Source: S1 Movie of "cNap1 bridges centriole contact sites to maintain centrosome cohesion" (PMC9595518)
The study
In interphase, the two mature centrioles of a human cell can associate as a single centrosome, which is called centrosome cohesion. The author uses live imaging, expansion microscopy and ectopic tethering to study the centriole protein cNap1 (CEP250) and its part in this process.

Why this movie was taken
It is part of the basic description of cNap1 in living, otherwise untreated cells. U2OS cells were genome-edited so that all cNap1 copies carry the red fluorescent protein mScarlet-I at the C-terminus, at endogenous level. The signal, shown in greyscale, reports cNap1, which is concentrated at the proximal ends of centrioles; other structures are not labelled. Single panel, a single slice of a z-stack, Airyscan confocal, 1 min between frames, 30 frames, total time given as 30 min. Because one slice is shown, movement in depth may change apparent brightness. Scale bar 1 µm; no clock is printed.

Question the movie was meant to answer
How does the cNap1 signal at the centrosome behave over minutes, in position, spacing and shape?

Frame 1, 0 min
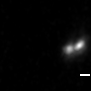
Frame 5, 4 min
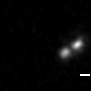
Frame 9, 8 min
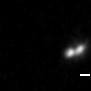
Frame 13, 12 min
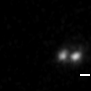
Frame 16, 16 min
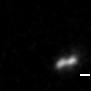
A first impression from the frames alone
The same centriole end tends to dim or blur when the gap opens. Seen: the dimmer site loses peak brightness at several widenings (4 min, 12 min, 27 min) and is broad and weak at 29-30 min, while its partner stays fairly sharp. It often recovers when the pair is close (for example 8-11 min). Inference: the excursions may be partly swings of one centriole in depth, hinged on the other. The true 3D stretch would then exceed the projected 1.3-1.7 µm, and the apparent partial closing at 29-30 min could be the pair tilting rather than the linker recoiling. The correlation is imperfect: the site is also dim at 1 min at ordinary spacing and sharpens at 28 min at wide spacing. It matters because the quoted linker extension depends on it.

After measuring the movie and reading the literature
Dimming of one centriole end, probably focus
In this one cell, one of the two centriole ends dimmed relative to the other at each of three widenings of the pair but regained its brightness as the gap narrowed after only one of them, which is most simply explained by that end slipping out of the single focal slice, although depth cannot be measured from the files available.

The test that would decide this, the depth of each centriole end in the z-stack, cannot be run: the stack is not provided. Nor can repetition in other cells be tested properly. What follows is one pair in one cell.

Seen: the lower-left cNap1 site dims relative to its partner at 3 of 3 openings (4, 12 and 24-26 min), in all four one-minute widening steps; steps drawn at random would do this rarely (p = 0.017), though I chose the step size after seeing the data. In the six widest frames its median brightness is 0.71 of its partner's, against 0.92 otherwise. Dimmer goes with broader. So the reader's first sentence stands for this cell.

The second half, recovery when the pair is close, mostly fails: the ratio rises on narrowing after 1 of 3 openings. The site stays dim at 5-6 min at ordinary spacing, and at 28-29 min gets dimmer as the gap shrinks. Across time the ratio follows spacing poorly: rho -0.12 in frames 1-25, and no clear relation after quadratic detrending or between successive frames. The first ten frames alone give -0.73, which weakens to -0.31 once detrended. Simulations disfavour a strong steady coupling but allow a weak one. The left site's own peak does track spacing after detrending.

Brightness between frames is unsafe: the total is constant to 1% while background noise triples, as a per-frame brightness correction would give. That cause is inferred.

The scale needs correction. The author's plotted distances for this cell match mine in shape (r = 0.94) at about half the size, and Figure 1B labels a similar bar 0.5 µm. The quoted 1.3-1.7 µm is probably 0.63-0.85 µm.

Untested: why the site dims. Partial loss of focus of one end in a single slice is simplest, about 60%. If so, under assumed axial blur, projection understates the widest distance by only some 2-10%. Tilt at fixed length since 26 min would dim the site more than seen; from 27 min, broad blur would allow it, so the reader's tilt account of the late closing stays open. A real hinge, or a turning or thinning cNap1 patch, is not excluded.

The two sum-projection movies show no dimming with distance, and in one the two amplitudes become more equal; clipping and overlap make this weak. The source paper plots the distances, not the brightness. Earlier work already computed 3D distances. What remains is a measurement caution from one cell.

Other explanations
1. True hinged swing: an end leaves the plane because the pair opens (reader): 0.2. For: 3 of 3 openings dim; event test p = 0.017; left peak tracks spacing. Against: recovery in 1 of 3; ratio coupling weak after detrending; one cell; depth untested.
2. Orientation or shape change of the cNap1 patch, or loss of cNap1 at one site: 0.12. For: spot shapes change. Against: ratio returns 0.62 to 0.80 within 1 min (26-27 min). Untested.
3. Processing or overlap alone: 0.08. For: gain evidently differs per frame. Against: a common linear gain leaves the within-frame ratio unchanged; equal-neighbour contamination is 3% or less beyond 0.86 printed µm. A nonlinear display mapping could distort it.
4. Late partial closing as tilt at constant length: cannot tell. Length fixed from 26 min predicts ratios 0.06-0.39 at 28-29 min, observed 0.55-0.56, against; fixed from 27 min predicts 0.50-0.56 at sigma 0.4, allowed. A rigid pair that tilts should look shorter when dim, so tilt alone does not explain the openings unless the pair was already tilted with both ends equally off focus.

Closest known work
Nearest: PMC9595518 (source, opened): same cell, same opening and closing, distance plotted; brightness against distance not mentioned in passages read.
PMC4441491 (opened at passages): computes 3D centrosome distance from 2D plus z distance, so the general worry is already handled in practice.
PMC5918241 (opened at passages): transient centriole splitting and rejoining in 3D confocal live imaging; larger splits, no one-site dimming in passages read.
PMC10488117 (opened at passages): centrosome movement in U2OS tracked on z-projections, not pair tilt.
Left as new: only the dimming at 3 openings of one pair, without a tested cause. Searches found no paper on it.

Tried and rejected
Raw peaks across frames: unsafe as gain evidently varies; within-frame ratio preferred, though left peak results are reported. Whole-movie correlation alone: unsafe as both quantities drift late. My earlier wording that the link is 'no better than chance' once drift is removed: withdrawn, since the opening-step test and left-only peak support a link. My earlier threshold of 1.27 for the six wide frames was wrong; they are all at 1.45 or more.
Control: synthetic frames at measured positions, one realisation each; injected slope 0.6 recovered (rho -0.98), zero slope gave rho 0.05, but its detrended r was +0.35 to +0.46, so 2000 noise simulations per slope were added.
S2/S3: flux ratio vs distance rho 0.12 (p = 0.62) and 0.06 (p = 0.76). S2 amplitude ratio rises with distance, rho 0.63 (p = 0.004), towards equality, the opposite of dimming; S3 0.14 (p = 0.44). Overlap and clipping limit these.

